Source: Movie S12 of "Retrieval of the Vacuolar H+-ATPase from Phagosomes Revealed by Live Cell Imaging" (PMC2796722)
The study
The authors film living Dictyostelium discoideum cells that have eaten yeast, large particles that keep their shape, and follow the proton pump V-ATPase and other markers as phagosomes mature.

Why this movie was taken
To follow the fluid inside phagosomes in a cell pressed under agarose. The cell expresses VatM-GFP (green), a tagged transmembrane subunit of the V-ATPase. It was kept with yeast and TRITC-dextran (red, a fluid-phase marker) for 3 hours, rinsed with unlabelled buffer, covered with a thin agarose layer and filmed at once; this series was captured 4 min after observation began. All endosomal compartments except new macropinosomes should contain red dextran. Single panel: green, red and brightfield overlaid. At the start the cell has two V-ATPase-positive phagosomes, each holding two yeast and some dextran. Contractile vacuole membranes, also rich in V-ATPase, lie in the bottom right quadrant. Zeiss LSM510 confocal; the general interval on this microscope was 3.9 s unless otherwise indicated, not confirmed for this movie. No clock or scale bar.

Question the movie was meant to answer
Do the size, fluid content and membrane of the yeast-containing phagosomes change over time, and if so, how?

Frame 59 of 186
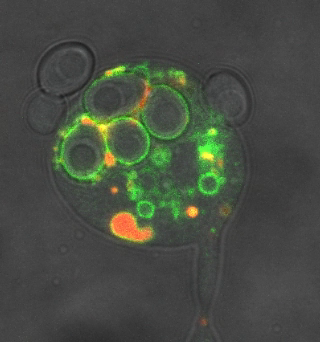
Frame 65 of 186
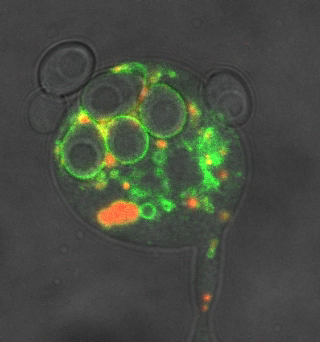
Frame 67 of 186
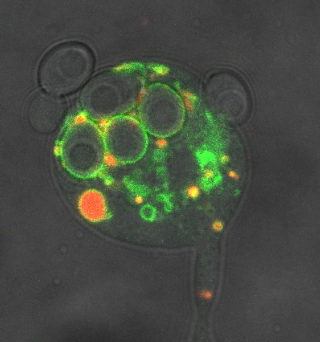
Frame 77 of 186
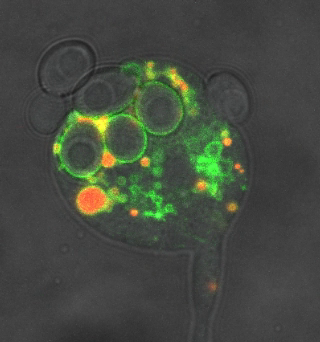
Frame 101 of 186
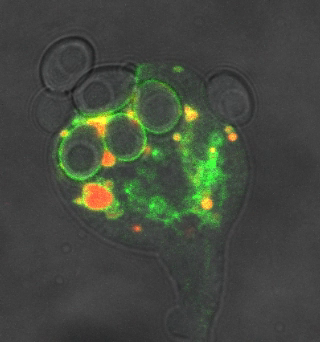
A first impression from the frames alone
A yeast becomes exposed while its phagosome membrane still carries V-ATPase. Seen: VatM and dextran disappear beside this yeast's outward side while VatM stays on its inner side. The yeast moves outward, touches an external yeast and takes on the same dark, sharp wall. This follows release of a large fluid vacuole from the same phagosome. Known: phagosomes normally lose the pump and neutralise before exocytosis. Inference: fusion with the plasma membrane can occur before wholesale pump removal, perhaps because compression or loss of the fluid cushion brings the phagosome against the cortex. Companion movies show a similar sequence, so the value here is that fluid, membrane and wall appearance are followed together.

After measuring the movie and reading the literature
Yeast expelled before its compartment loses proton pumps
In this one pressed amoeba, a swallowed yeast becomes exposed to the outside while membrane behind it still carries the acid-making pump, which is the "premature exocytosis" the authors themselves report for this very cell.

Dictyostelium normally strips the proton pump from an old phagosome before expelling what it could not digest. The first reader noticed a yeast that seems to reach the outside while the pump is still on its phagosome. The observation is real (1 of 1 event in this movie), and it is the authors' own result.

What the movie cannot test comes first: with no outside dye, z-stack or pH marker, fusion with the plasma membrane and its cause are inferred.

The outer yeast of the upper phagosome has a VatM rim all round until about frame 59. On the outward side VatM falls from 76 (frame 55) to 12 (frame 65) and 2 (frame 80), while the neck side holds at 53-64. Dextran beside the outward wall goes too. The VatM-free region grows from zero at frame 61 to 104 degrees at 72 and 156 at 101. The other phagosome and the second yeast show no lasting loss, which excludes bleaching or a general focus change. The wall darkens to external contrast. The inward VatM forms its own peak, separate from the second yeast's membrane. Going the other way, outward VatM had already dropped by about a quarter after the phagosome expanded, the wall change is small, and the yeast is only half exposed at the end.

Of five companion movies, two agree: S9 by measurement, with outward rim 85 to 17 while inward holds, and S8 by eye. S10 and S11 cannot be scored because FITC-yeast is green. S5 shows the normal order, pump first.

The best explanation is premature exocytosis, about 95% likely here; a thin remaining cover is the main rival. The suggestion that losing the fluid cushion causes fusion fits the order in this cell, but the authors' dilution and FITC evidence places first contact at expansion, before the vacuole leaves, and only 11 of 14 cases expanded.

The paper reports this cell in Figs 10 and S2, draws the route in Fig 7, and names immobilisation as trigger in 14 of 14 cases. The nearest later work opened, on Cryptococcus in Dictyostelium, describes the normal order.

Only one detail is unplotted: neck dextran dips at expansion, recovers by frame 51 and is lost as the rim opens, while the control neck is steady. Early resealing could do this, but so could movement or endosome fusion, and Fig 8 argues against it. Interest is low.

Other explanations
1. A VatM-free membrane or thin cytoplasm still covers the yeast: for, single plane and no outside dye; against, dextran goes too, the arc widens progressively, the wall reaches external contrast and a sharp notch with the external yeast appears. About 4%; untested directly.
2. Focus shift or bleaching: against, neighbouring rims hold and the external wall is unchanged over the interval. About 1%.
3. Normal exocytosis after full pump retrieval: against, inward VatM remains as its own peak; S5 shows the alternative. Under 1%.
4. (Cause, not event) vacuole release removes a fluid cushion: order fits here; against, the paper's pH and dilution evidence. About 5%.

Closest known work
PMC2796722 (opened; source and nearest): same event, same cell, same interpretation. Left as new: only the angular measurement of the opening and the neck dextran trace. PMC5900056 (opened by keyword passages): Dictyostelium with VatM-GFP and Cryptococcus; pump normally lost before exocytosis, plus a WASH-independent escape; differs in cargo and no agarose-driven premature release seen in the passages read. PMC9302974 and PMC6935858 (not opened, search abstracts only): non-lytic yeast expulsion from macrophages; related theme.

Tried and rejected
Bleaching, focus and splicing checked and rejected. First control coordinates in a check were wrong, replaced in a check. Exit of the second yeast: not seen by frame 186, VatM rim still present. Long VatM retention in the cup: a separate inward peak lasts to frame 186, roughly 7-8 min at 3.9 s, against Fig S1's loss of two-thirds in 75 s; but one line in one plane beside other VatM membranes, and a yeast not detached, so not claimed as new.

